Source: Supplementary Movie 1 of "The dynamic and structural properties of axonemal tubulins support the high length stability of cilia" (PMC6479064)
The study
The authors purify tubulin from the axonemes (microtubule cores) of flagella of the green alga Chlamydomonas reinhardtii, let it polymerise in a flow channel, and compare how these microtubules grow and shrink with those made from bovine brain tubulin.

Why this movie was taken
It shows a single microtubule assembling from purified axonemal tubulin; there are no cells. In this assay microtubules extend from stabilised (GMPCPP) bovine brain seeds, fixed to the coverslip by antibodies, in tubulin with GTP at 28 °C. Imaging is label-free interference reflection microscopy: grey levels come from reflected-light interference, not a fluorescent dye, and depend on the amount of material and its height above the glass. There is one panel. The printed clock runs from 00:00 to 15:00 (read as min:s) over 181 frames, about 5 s apart. The scale bar length, tubulin concentration, axonemal fraction and which end is plus are not stated for this movie.

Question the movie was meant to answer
How do the length, shape and contrast of the microtubule and its two ends change over time?

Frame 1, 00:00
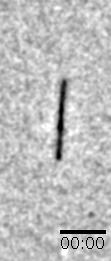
The system is a single microtubule rebuilt outside the cell. Its foundation is a seed of bovine brain tubulin locked in place by GMPCPP, a GTP analogue that is hydrolysed so slowly that the lattice hardly depolymerises, and antibodies tether it to the glass. Around it is free Chlamydomonas axonemal tubulin carrying GTP. Dimers should add at both seed ends and hydrolyse their GTP after incorporation. In microtubules generally, a cap of GTP-tubulin protects the growing end, and its loss triggers rapid shrinkage (catastrophe), normally back to the stable seed. Plus ends usually grow faster than minus ends, so unequal growth could later suggest polarity. The experiment asks how tubulin from a long-lived flagellar structure behaves without the axoneme's associated proteins.

At time zero the polymer is a short, straight rod nearly 1.8 scale bars long (about 5 µm if the bar is 3 µm, as in the study's bovine control movie), strongly dark throughout and ending abruptly at both ends, as expected of a stiff seed held close to the glass. No fainter or wavering extension projects from either end, so axonemal growth is not yet detectable, though without a label a very short extension could pass for seed. The slightly thicker, darker patch near the middle is probably bound material or a seed-to-seed junction; this frame cannot decide.

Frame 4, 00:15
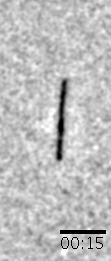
The seed is holding its length, and neither end has visibly begun to elongate. Over these 15 seconds both ends stay abrupt and in the same place, with no thinner or wavering extension beyond them. The absence of shortening fits a GMPCPP lattice that does not depolymerise, and the unchanged position and strong contrast fit firm tethering close to the glass.

Dimers may still be binding and leaving at the tips. In other in vitro work, outgrowth from seeds often starts after a lag, because early additions are lost before a stable growing end forms. Probably that is happening here, or the tubulin or temperature is still equilibrating, or the new polymer is shorter than the optical resolution; these frames cannot separate them. The thicker patch near the middle persists throughout, so it is stably attached material or part of the seed rather than something briefly passing.

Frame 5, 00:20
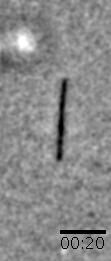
The seed still has not visibly elongated. Over these five seconds both ends stay abrupt and in place, with no fainter or wavering extension beyond either, so the lag before detectable axonemal growth continues. Five seconds is a short test, though: at the rates of about a micrometre per minute often measured for brain tubulin plus ends in vitro, a tip would advance less than 0.1 µm, below what light microscopy resolves. Dimers could therefore be adding, or binding and leaving, without showing.

The one new object, a compact signal off to the side of the seed, is probably a particle or protein aggregate drifting in from solution. It appears within one frame, is not filamentous and does not touch the seed, so it is not polymer growth. The overall greyer background probably reflects contrast rescaling around this strong signal, not tubulin collecting on the glass.

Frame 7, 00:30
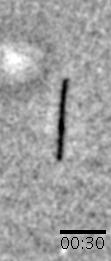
The seed still has not elongated. Both ends remain abrupt and in place, with no faint or wavering extension, so no growth is detectable over the whole first half-minute. Growth at about a micrometre per minute, as brain plus ends can reach in vitro, would have added roughly half a micrometre and should show. That is a demanding yardstick, however: in the study's own bovine control movie a clear growing end advances only about 0.2 µm per minute, which would add about 0.1 µm here and would be hard to see. The first half-minute therefore excludes fast growth but not a normal, slow start. The axonemal dimers may be binding and leaving without establishing a stable growing tip, the reaction may not yet be at its working concentration or temperature, or growth may simply be below resolution.

The neighbouring particle moves one way and then back past its starting point, becoming more diffuse, while the seed stays put. It is therefore probably an aggregate diffusing freely at varying height, not material bound to the glass or joining the microtubule.

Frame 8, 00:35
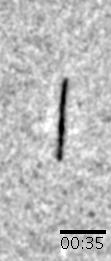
The seed still shows no elongation: both ends stop where they did five seconds ago, with no fainter or wavering extension beyond them, so the lag before detectable axonemal growth now reaches 35 seconds. This short step adds little to the earlier limit, and dimers may still be exchanging at the tips below the resolution of the microscope.

The neighbouring particle has gone within one frame and left nothing on the glass, which strengthens the view that it was an unbound aggregate that diffused or was carried away, either sideways or too far above the surface to give a signal. The surroundings returned to their earlier grey level as it left, which supports contrast rescaling rather than tubulin coating the glass. The thicker middle patch stayed in place, so it remains stably part of the seed or bound to it.

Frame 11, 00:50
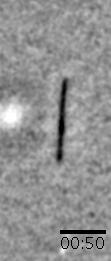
Axonemal tubulin may just be starting to add at the lower end. Averaged over 00:40–00:50 that end lies about a fifth of a filament width farther out than during the first 35 seconds, while the upper end has not moved, so the polymer has lengthened slightly rather than drifted. The step is larger than the very small scatter of the first eight frames, but no distinct tip can be seen yet and it needs to persist to count as growth. A single microtubule is only 25 nm across, so its imaged width is set by diffraction (about 0.12 scale bars, or 0.35 µm if the bar is 3 µm) and serves as a rough ruler. On that scale the gain is under 0.1 µm, far below what steady growth at a micrometre per minute would give, but what an end growing at the roughly 0.2 µm per minute of the study's bovine control would add in less than half a minute.

A second rounded particle appears beside the seed, absent five seconds earlier and not touching it. It is probably another aggregate diffusing near the glass, perhaps the same one returning. Its arrival again coincides with a greyer background, further supporting contrast rescaling rather than tubulin adsorption.

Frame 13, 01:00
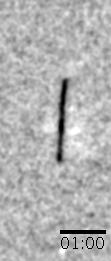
Axonemal tubulin has probably added a first short length at the lower end. That end now lies about a third of a filament width beyond its starting position, continuing the small advance seen since 00:40, while the upper end stays where it was. If the scale bar is 3 µm this is only about 0.1 µm, too short to show as a separate tip, so it is known from the shift of the edge rather than from a visible extension. An advance at one end only argues against stage drift, although a small change in focus or height at that end cannot be strictly excluded. The fixed upper end again fits a GMPCPP lattice that is not depolymerising.

The neighbouring particle moved more than half a scale bar toward the seed within five seconds, becoming more diffuse, and by 01:00 was no longer a compact spot. Such movement fits an unbound aggregate drifting or diffusing, probably rising from the glass. Weak patches flank the seed's middle; the one on the particle's side was already there at time zero and is probably a fringe around the thicker patch, while the other may be the aggregate passing above the seed. The seed did not shift sideways, so there is no evidence that the aggregate bound.

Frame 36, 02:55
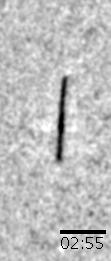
The short axonemal addition at the lower end has stalled. Averaged over many frames the polymer lengthens by less than a tenth of a filament width between 01:00–01:25 and 02:55, after gaining roughly half a width since the start. The upper end still shows no clear extension. A small shift of the whole polymer toward the upper end is shared by both ends, the middle patch and a spot on the glass, so it is probably stage drift, not growth.

Starting and keeping a stable tip is therefore probably the hard step: a little polymer forms, then pauses. How large this barrier should be is disputed in other work; blunt brain seeds can start growing almost at once from a single added dimer, yet another coverslip preparation needed a high tubulin concentration (PMC7338055). In the study's bovine control at least one seed end extends steadily from the first frame, at about 0.2 µm per minute. A mismatch between the GMPCPP bovine lattice, often 14 protofilaments, and axonemal tubulin's preferred lattice could slow the start here, but that is a guess.

The pale patch beside the middle persists throughout, so it is probably an interference fringe around the thicker patch. The diffuse aggregate emerges on the other side of the seed by 01:05 and is gone within about fifteen seconds, so it had passed the seed without binding.

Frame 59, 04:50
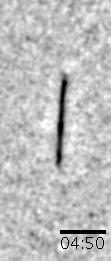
Axonemal tubulin is now extending both seed ends. The microtubule is about 8% longer than at 02:55 and 11% longer than at the start. The lower end, which had paused after a very small early gain, advanced by somewhat over half a filament width between 03:15 and 03:35, then nearly stopped. The upper end gained a similar length more gradually, and it now finishes in a fainter, less abrupt tip. Both gains are near the resolution limit, but they persist through 04:50, so flicker is unlikely.

Enough dimers have apparently bound to survive early loss and form short extensions, though not yet sustained growth. The lower extension first looked paler than the seed and later darkened. It may have been an incomplete, tapered lattice that filled in, or a free tip that settled closer to the glass; contrast alone cannot separate these. The ends are too similar to assign polarity. The seed's middle patch persists, consistent with addition only at the tips.

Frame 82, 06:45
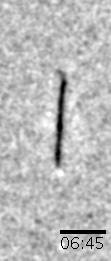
Axonemal tubulin is now building a curved structure at the upper end and a raised one at the lower end. The faint upper tip seen at 04:50 bends to one side by about 05:30 and keeps that bend through 06:45, extending one to two filament widths beyond the dark shaft. At the lower end the dark shaft stays put, but from about 06:00 a small bright spot sits just beyond its tip and persists. Reversed contrast attached to the end is what interference should give for a short extension lifted off the glass, so this end has probably grown too, out of the plane.

A closed microtubule is far too stiff for thermal motion to bend so short a piece as the upper tip this sharply. That tip is therefore probably an open sheet or a few protofilaments that have not closed into a tube. Less material would make it faint, though lifting off the glass would also do so. Gently curved sheets, sometimes very long and still joined side to side, are known at microtubule ends under growth conditions (PMC6281474). Persistence here suggests that axonemal protofilaments hold together well without closing; in the study's bovine control, growing ends stay straight and dark. A bound fragment is less likely, given the gradual appearance. Nothing here settles polarity.

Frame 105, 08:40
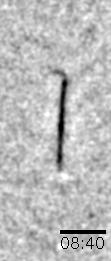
Axonemal tubulin keeps adding to the curved structure at the upper end, which nearly doubles in length along its curve and now turns almost at right angles to the shaft. The extension is gradual and stays on the same side, so it looks like polymerisation along an existing curve, not a tip swinging in solution. The hook gained about 0.15 scale bars in nearly two minutes, roughly 0.2 µm per minute if the bar is 3 µm, much like a growing bovine end in the study's control movie. Growth is therefore ordinary in rate and unusual in shape.

The hook stays fainter than the seed, which still fits an open sheet or protofilament bundle, though height could contribute. Isolated protofilaments favour a bend of about 0.2 radians per subunit (PMC7387542), a radius near 20 nm; this arc is well over ten times gentler, so lateral bonds probably hold several protofilaments together and resist curling. A strained closed tube pinned to the glass is not excluded.

The lower end also gains up to about one filament width, mostly after 08:00, as a straight, paler tip. The bright spot beyond it shifts outward and sideways, away from the side the upper hook takes, so the raised lower extension is probably lengthening and bending too. Neither end shows catastrophe.

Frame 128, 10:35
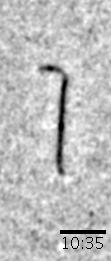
For about 95 seconds the upper hook lengthens only slightly and stays pale. Between 10:20 and 10:35 its outer arm then becomes almost as dark as the seed, after one frame in which it looks broad and blurred, and its visible length grows by about a quarter of a scale bar, some two filament widths. The seed's contrast hardly changes, so rescaling does not explain this.

Axonemal protofilaments may have joined laterally into a fuller lattice, but a sheet zipping shut from the seed should darken at its base first, and here the bend remains paler than the arm beyond it. The arm may instead have settled toward the glass, which would also reveal length previously too faint to see. A real burst of growth is not excluded either: a companion movie of this study follows an axonemal end through sudden fast growth phases. Faintness and darkening alone therefore do not measure protofilament number.

The lower end also gains a little and now curves the opposite way, toward the bright spot that marks its raised part. That spot weakens by 10:35, possibly because part of the raised tip came down. Curvature at both ends suggests a property of axonemal assembly, not one damaged end.

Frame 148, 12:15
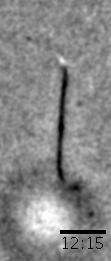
Both axonemal extensions now behave as curved filaments that move off and onto the glass. By 10:50 the upper arm has swung from nearly perpendicular to the shaft to an oblique angle, then lengthens until 11:25–11:40, reaching about one scale bar including its outermost, bright stretch. The hint of dark beyond at 11:10 is expected when height alternates the interference, so height contributes to contrast; the number of protofilaments may too.

At 11:45 the outer arm loses more than half its darkness along its whole length within one frame, while its base stays dark. A thin pale line keeps the old course until about 11:50, then a stub with a short bright tip remains through 12:15. The arm may have tilted upward as one piece, or most of its lattice may have been lost in a catastrophe, leaving a few protofilaments; companion movies of this study are described as showing stable protofilaments after axonemal catastrophe. Breakage is also possible.

At the lower end the bright spot disappears at about 11:25 and a dark hook takes its place by 11:40. Some of that hook is probably the raised extension coming down, and some is growth. At 12:15 a dark spot lies where its outer arm was, probably the same extension with a raised bend, though the large blurred object, probably an aggregate passing nearby, confuses contrast there.

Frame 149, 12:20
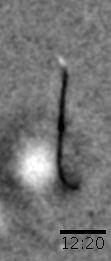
The lower axonemal extension is one continuous curved filament. Its outer arm, an isolated dark spot at 12:15, now joins the shaft through an unbroken bend, while the far end has hardly moved. Filling that gap by polymerisation would mean adding over one filament width in five seconds, far faster than anything this end has done, and without advancing the tip. More probably the bend settled closer to the glass, or interference from the passing aggregate stopped masking it. This supports the 12:15 reading of a single extension rather than a broken piece, and it shows that a gap in contrast need not be a gap in the polymer.

The upper stub and its bright, probably raised tip stay unchanged within flicker, so its lost arm shows no regrowth or sudden return; five seconds cannot yet separate catastrophe from upward tilting or breakage. The aggregate moved about one scale bar along the seed, so it is still unbound, and the shaft stayed in place.

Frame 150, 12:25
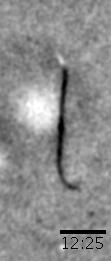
The axonemal extensions neither grew nor shrank measurably in these five seconds. The lower hook keeps its curve and its end stays in place, and it remains continuous now that the aggregate has moved more than a scale bar away along the shaft. That strengthens the reading of one intact curved filament, since the link through the bend no longer depends on a neighbouring object's contrast. The outer arm looks thinner and paler, but its reach is unchanged. It has therefore probably risen slightly, or lost the dark fringe the aggregate cast on it, rather than shed tubulin; protofilament loss along the arm cannot be strictly excluded.

The upper stub's bright tip is slimmer and perhaps marginally longer, by less than a filament width, so this is not yet evidence of regrowth. The lost arm has not reappeared, leaving catastrophe, breakage and upward tilting all possible. The aggregate passed the shaft without displacing it or leaving visible material, so it still appears unbound.

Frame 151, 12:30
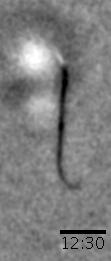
Neither axonemal extension has measurably changed length in these five seconds. The lower hook keeps its bend and sideways reach, though its outer arm is paler and its end may turn slightly back toward the seed. That is within what a flexing, partly raised filament would do. The lower shaft and middle patch, part of the stable seed, also look thinner, so much of the paling probably reflects contrast rescaling around the bright aggregate, not tubulin loss.

The upper tip stays bright, at the same oblique angle, and may be slightly longer, but the aggregate's halo now overlaps it, so regrowth cannot be claimed. The missing arm has not returned. The seed's upper end darkens only beside that halo, probably through overlapping interference rather than added lattice.

Two diffuse objects now lie beside the shaft, the weaker one near the 12:25 position. My earlier tracking of a single moving aggregate is therefore uncertain, as there may be several. Neither displaces the seed.

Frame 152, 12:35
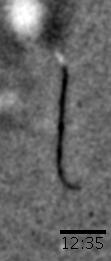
Both axonemal extensions are holding their length, and the departing aggregates give a cleaner view of them. The lower hook keeps its bend and reach but is darker again, together with the shaft, so its paling at 12:30 came from contrast rescaling, not lost tubulin.

The upper stub, now free of the halo, keeps its oblique angle and is no longer than before, so the slight lengthening suspected at 12:25 and 12:30 was not regrowth. The narrow neutral gap between dark shaft and bright stub is what a continuous filament climbing off the glass should give, as interference passes from dark to bright with height. The missing arm has not returned about 35 seconds after it was last found lost. That makes a brief upward tilt somewhat less likely, but does not separate catastrophe followed by a pause from breakage.

The two diffuse objects moved off in different directions, so at least two unbound aggregates are present.

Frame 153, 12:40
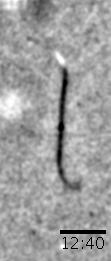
The lower axonemal extension is probably flexing off the glass at its free end, while neither extension measurably gains or loses length. The hook keeps its bend and sideways reach, but its outermost part becomes paler and broader, with a slight upturn toward the seed. The departing aggregate has let overall contrast rise, which should have darkened the arm, so this paling is not rescaling as at 12:30. A tip attached only through its bend would rise and sway thermally, blurring as it does. Fraying or loss of some protofilaments could also pale it, and a return to full darkness within a few frames would favour height.

The upper stub looks much brighter, but its tip and angle are unchanged, so this is mostly rescaling rather than added tubulin. Even with the halo gone, no arm extends beyond the stub. A pause after catastrophe or breakage therefore remains more likely than a brief upward tilt.

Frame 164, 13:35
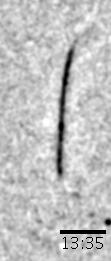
The upper axonemal extension suddenly lengthens, while the lower one moves off the glass. The upper bright stub, tilted at 12:40, turns nearly in line with the shaft by 13:00. Its visible end then advances about 0.3 scale bars between 13:15 and 13:25 and keeps going, while the dark boundary behind it follows outward. By 13:35 most of this stretch is dark and curves toward the opposite side, with a faint pale trace possibly continuing beyond. A raised, foreshortened filament being laid onto the glass would look like this. So would fast growth, perhaps along protofilaments that survived the loss at 12:00: the advance runs through successive frames rather than in one jump, and axonemal ends do have fast growth phases in a companion movie of this study. The two cannot be separated here, and both may contribute.

The lower hook stays until 13:25, when it opens and pales, then has mostly lost its dark contrast by 13:30. Catastrophe or breakage could explain this, but a weak pale-then-dark trace ending near its former tip at 13:35 suggests it may have risen instead. The dark shaft now spans about 2.8 scale bars, against 1.8 for the seed, so it must include axonemal lattice that contrast cannot distinguish from seed.

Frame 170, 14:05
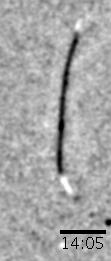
Both axonemal extensions are still present, and the lower one has mainly changed height, so the loss of the lower hook at 13:30–13:35 was probably not catastrophe or breakage. A thin bright trace marks the outer part of the lower arm by 13:40, then strengthens and spreads back toward the shaft through 14:05, ending beside the weak dark spot near the former tip. Regrowth would advance outward from the shaft; this order instead fits an intact filament rising into the bright interference range. The dark spot may be its tip arching back to the glass or climbing into the next fringe.

The upper dark shaft gains a further 0.2–0.3 scale bars between 13:35 and 13:40, along the earlier faint trace, then stops. This ends the rapid advance under way since about 13:15. The extension now measures at least 1.2 scale bars from the seed, more than the roughly 1.0 visible before its loss at 11:45–12:00, so settling of the old arm alone would have to include length hidden then; some new lattice is likely. Its bright tip fades at 14:00 and partly returns, probably through flexing.

Counting the bright ends, the polymer now spans about 3.8 scale bars, more than twice the seed. Because tilt hides length, this is a minimum, and step-by-step growth rates remain unreliable.

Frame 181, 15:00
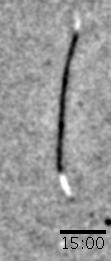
The lower axonemal extension is slowly swinging into line with the shaft while staying raised. Its bright arm turns through roughly ten degrees and gains under 0.1 scale bar, mostly because the end of the dark shaft pales, so the lift-off point has probably shifted toward the seed rather than the tip growing. The weak dark spot moves with the arm while a nearby spot on the glass stays fixed, so it probably belongs to the filament, either touching down or in the next interference fringe.

The upper tip brightens and fades repeatedly, and its reach at 15:00 matches 14:15, indicating flexing without clear net growth. The rapid advance that ended at 13:40 has not resumed.

The polymer finishes near 3.9 scale bars, against 1.8 at the start, with no confirmed catastrophe. Sharp bends in such short pieces earlier in the movie suggest curved, incompletely closed axonemal protofilaments, and the straightening of both arms could reflect partial closure. Height also changes the contrast of both ends, so contrast cannot settle how many protofilaments are present, nor polarity.

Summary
A GMPCPP-stabilised bovine seed, tethered to the glass, templates GTP-bound Chlamydomonas axonemal tubulin. The lower end makes a first, barely measurable gain between about 00:40 and 01:10, then pauses; both ends carry short extensions by 04:50. The upper one becomes a pale hook from about 05:30, turning nearly at right angles by 08:40. The lower one carries a bright, probably raised tip from about 06:00 and shows a dark hook, bent the opposite way, by 11:40. Such sharp bends in such short pieces suggest curved, incompletely closed protofilament sheets, since closed microtubules are stiff. Ends in the study's bovine control movie stay straight and dark.

From about 10:50 the extensions swing and change contrast, partly by moving off and onto the glass. The upper arm fades along its length at 11:45, leaving a stub; its end then advances rapidly from about 13:15 to 13:40. That could be settling, or fast growth along surviving protofilaments. The lower hook loses its contrast by 13:30 and reappears in place, which fits height change. By 15:00 both extensions lie much closer to the shaft's line, and the polymer spans about 3.9 scale bars, against 1.8 initially.

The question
Partly answered. The microtubule more than doubles in visible length (00:00 versus 15:00), with no confirmed catastrophe. The upper end gains roughly 1.4 scale bars and the lower roughly 0.8, measured along the filament to the outermost visible ends; tilt may hide more. Shape is answered best: abrupt straight ends (00:00) become hooks (08:40 above, 12:30 below), then gently curved or oblique extensions (15:00). Contrast changes from dark to pale to bright in the extensions, while the seed stays dark. The movie cannot separate height from protofilament number, give reliable step-by-step growth rates, or prove polarity, although the faster upper end is the likelier plus end.

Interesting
1. Both ends hook and later straighten. The lower extension is about as long around its hook at 12:30 as along its raised arm at 15:00 (about 0.8 scale bars each), so it probably changed shape rather than grew. Curved sheets may close into tubes, implying lateral bonds that hold before closure. Moderate confidence in the straightening, low in closure; cryo-electron tomography of samples frozen at successive times would test it.

2. Growth starts hesitantly: a tiny gain at one end in the first minute, a pause, and clear extension of both ends only after three minutes. In the bovine control an end extends steadily from the first frame at about 0.2 µm per minute. Axonemal tubulin may start poorly from a bovine lattice, perhaps through protofilament mismatch. The pause is clear in this filament, but its cause is a guess; compare bovine and axonemal GMPCPP seeds at matched tubulin concentrations, with temperature recorded.

3. The upper arm is lost and returns quickly. Its end covers about 0.8 scale bars in some 25 seconds, then stops. Bovine control extensions instead vanish back to the seed and regrow slowly. Axonemal protofilaments that survive a partial loss could guide fast regrowth; companion movies are described as showing stable protofilaments after axonemal catastrophe and fast growth along them. Low confidence, because settling onto the glass could look similar; labelled tubulin with TIRF and height-calibrated interference imaging would separate growth from tilt.

